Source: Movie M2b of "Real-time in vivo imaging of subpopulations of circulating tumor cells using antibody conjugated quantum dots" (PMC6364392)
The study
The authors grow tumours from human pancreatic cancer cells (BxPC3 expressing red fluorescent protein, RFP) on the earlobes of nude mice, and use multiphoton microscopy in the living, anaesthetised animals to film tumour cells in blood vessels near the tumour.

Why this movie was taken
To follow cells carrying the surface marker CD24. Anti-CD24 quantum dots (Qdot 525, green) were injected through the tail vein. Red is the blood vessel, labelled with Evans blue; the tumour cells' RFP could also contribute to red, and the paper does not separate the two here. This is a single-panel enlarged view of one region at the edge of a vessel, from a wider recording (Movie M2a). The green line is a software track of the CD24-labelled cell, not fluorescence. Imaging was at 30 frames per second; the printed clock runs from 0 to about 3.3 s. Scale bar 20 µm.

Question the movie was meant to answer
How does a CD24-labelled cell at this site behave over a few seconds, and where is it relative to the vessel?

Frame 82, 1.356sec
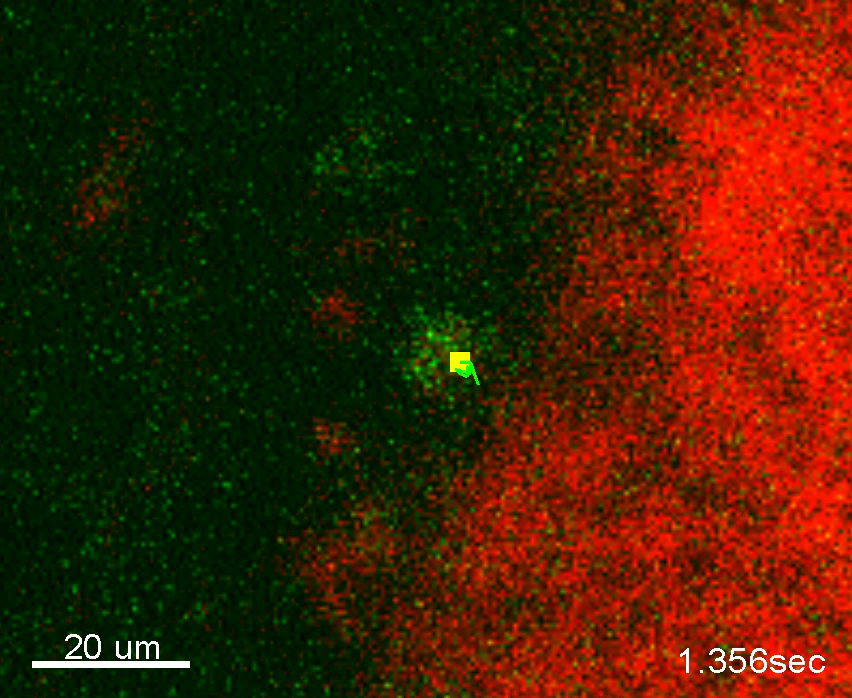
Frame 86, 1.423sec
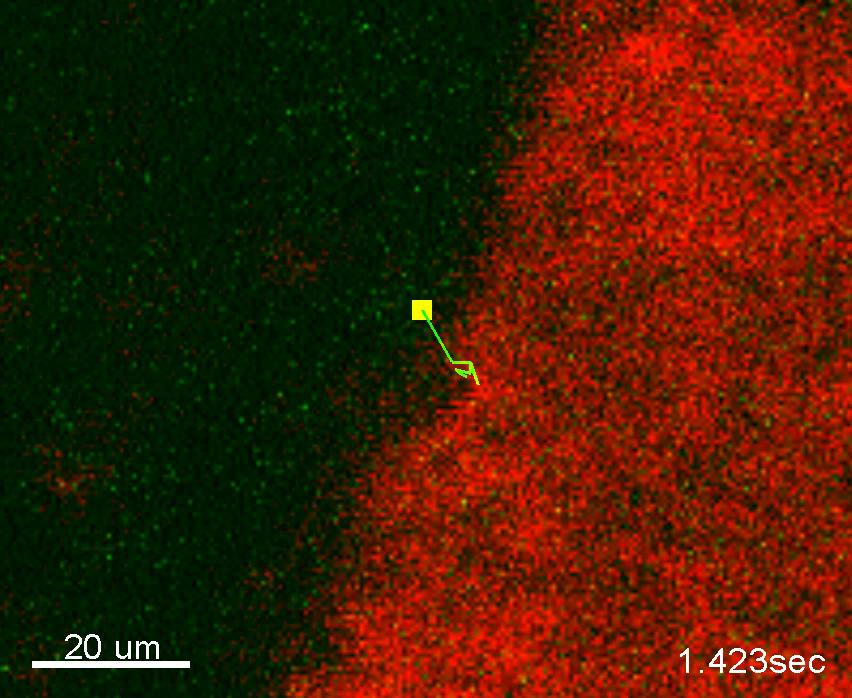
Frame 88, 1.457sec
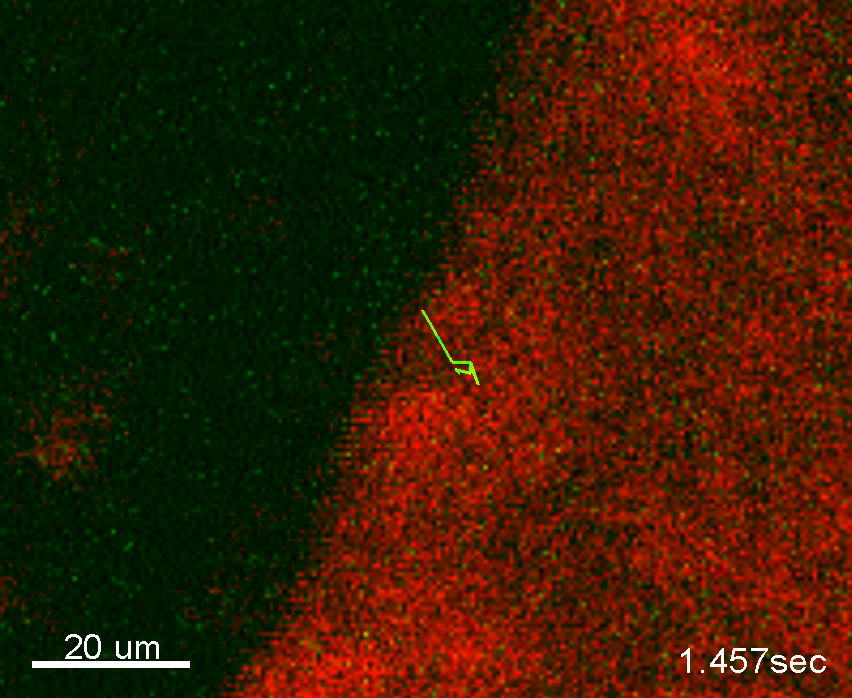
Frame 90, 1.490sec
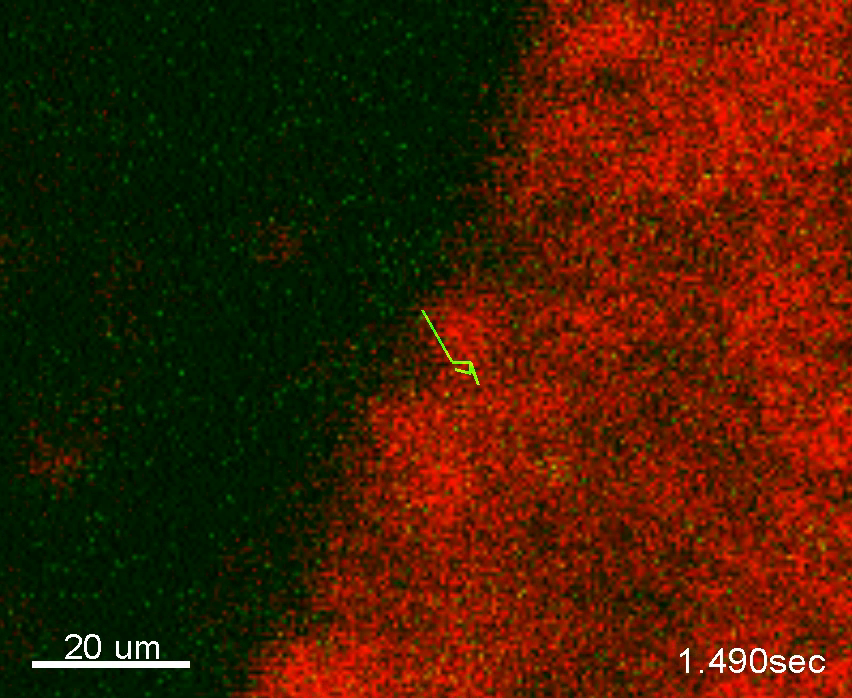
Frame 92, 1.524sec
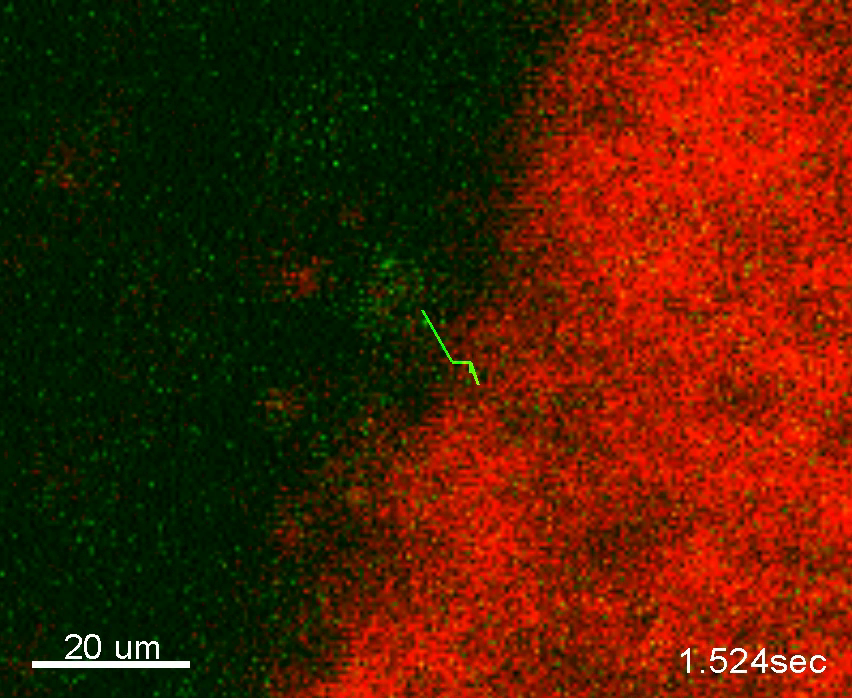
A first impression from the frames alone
Apparent vessel-wall crossing is better explained by tissue moving a retained cell through the optical plane. Seen: the cell vanishes for about 0.1 s twice, each time with its neighbours fading or shifting and the plasma margin advancing, and both times it returns at its usual spacing. The largest track jumps occur at these lurches, including one of about 8 µm that ends where no labelled cell is visible. My notes record that the wider recording is titled as a cell moving across the vessel wall, yet no crossing is visible here. Established: transendothelial passage of whole cells normally takes minutes. Inference: velocities taken from this track would mostly measure tissue motion and marker errors.

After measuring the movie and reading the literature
"Wall-crossing" cell mostly rides with moving tissue
A labelled cell filmed beside a blood vessel seems to jump and vanish twice, but all six other labelled objects measured around it vanish at the same moments and come back, so this clip shows tissue jerking through focus and no crossing of the vessel wall.

Three things this clip cannot supply come first: a depth stack, a breathing trace and a wall marker. The size and driver of the movement, and the true wall position, are therefore untested. The result concerns one cell in one recording.

The movie is offered as a CD24-labelled cell moving across a vessel wall. For 3.3 seconds it shows a cell beside the plasma while the tissue twice jerks through focus. The file has 100 real images, each doubled. In 2 of 2 lurches the cell's green signal drops to 11 units or less for about 0.13 s and recovers. In the wider view, 7 of 7 green objects, the cell included, dim and return together; the two weakest only reach noise, and one control window also fluctuates. A migrating cell cannot make distant objects vanish. The red tissue pattern matches rest at about 0.9 between lurches and 0.3 at their centres, whatever lateral shift is allowed, yet the two lurch patterns match each other at 0.95. The same other plane is visited twice.

Does the cell move once tissue motion is removed? Mostly no, with a remainder. After registration it still shifts about 2 micrometres outward between plateaus, the largest of six green objects. A simple bootstrap even gives an outward slope in the second plateau (-0.58 micrometres/s); allowing for serial correlation the slope includes zero. My first before-and-after match was looser than I stated: only three early images match later ones within 1.5 micrometres. In favour of tissue deformation, the remainder begins near its late value, rises and falls with the tissue, and the gap to the plasma narrows from 13.4 to 10.8 micrometres, without contact. Crossing or retreat from the vessel is thus not seen; a slip of up to 2 micrometres is not excluded.

The drawn track misleads: its only three steps above 4 micrometres (6.3-7.8) fall at lurches, one ending where no labelled cell is visible. Micrometres rest on printed bars, which disagree with the stated field by about 1.6-fold.

Breathing is a plausible driver (1.65 s between events, isoflurane), inferred from two events. None of three independent movies showed such a lurch, though two are very short.

The paper reads this cell as moving toward peripheral tissue; Fig. 5 is one still with the cell already outside the drawn wall. Earlier crossing is neither shown nor disproved. Respiratory motion posing as cell displacement is documented (nearest: PMC7187339); only its application to this clip is left as new. The first reader was right about the lurches: they are an artefact.

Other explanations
1) Whole-cell wall crossing in this clip. For: title and text of the paper. Against: cell lies outside the plasma before and after, the gap narrows by 2.6 um without contact, and distant objects vanish too. About 1%. 2) A small real crawl or mechanical slip, 2 um or less, outward. For: largest residual among six green objects; outward slope in plateau 2 under the simple bootstrap. Against: residual follows tissue state, slope not distinguishable from zero under block bootstrap, margin moves the same way. About 8%; not excluded. 3) Pure in-plane shift. Against: no shift within 27 um restores the pattern. About 2%. 4) Detector dropout, blinking or splice. Against: red remains bright while its pattern changes gradually and reversibly. Below 1%. 5) Vessel pulse or dilation as driver, in place of breathing. Against: interval far slower than a mouse heartbeat (established knowledge); untested directly. About 5%; other non-respiratory movements (twitch, stage) about 15%. 6) The object may be a resident cell and not a tumour cell: red inside is 30 against 4 around it, which RFP, bleed-through, autofluorescence or Evans blue could each give. Untested; does not change the motion result.

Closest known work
PMC7187339 (opened), the nearest: review stating that respiration and other physiology move tissue, and that small XY or Z disturbances misrepresent displacement and speed, giving false positives. Same mechanism; differs in not treating this recording. What is left as new is only its application to this one published clip. PMC3543396 (opened): frames corrupted by breathing under isoflurane and software to remove them; other tissues. PMC4334969 (opened): drift, including from respiration, taken for directed migration; corrected with passive particles; T cells. PMC8811052 (opened): mouse lung, tumour cells extravasate on average 11.6 h (spontaneous) or 28 h (injected) after arrival; arrival-to-exit time at 8 h sampling, not the duration of the crossing step. One search for a published re-analysis returned only the source paper.

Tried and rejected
Fixed-window centroids failed when plasma entered the windows, so I followed centroids and then template-matched overlay-free M2a. Red patch r4 was unstable (residual -2.06, SD 1.2-1.3) and was dropped from the last reference. M2b margin thresholds were unstable in mid and low rows, so the gap was remeasured in M2a. The strict matched-state test could not be met (no pairs within 0.6 um). Direction and size of the axial movement cannot be measured from one plane. Low image-to-mean correlation in M4 mainly reflects flow and is not used as evidence.

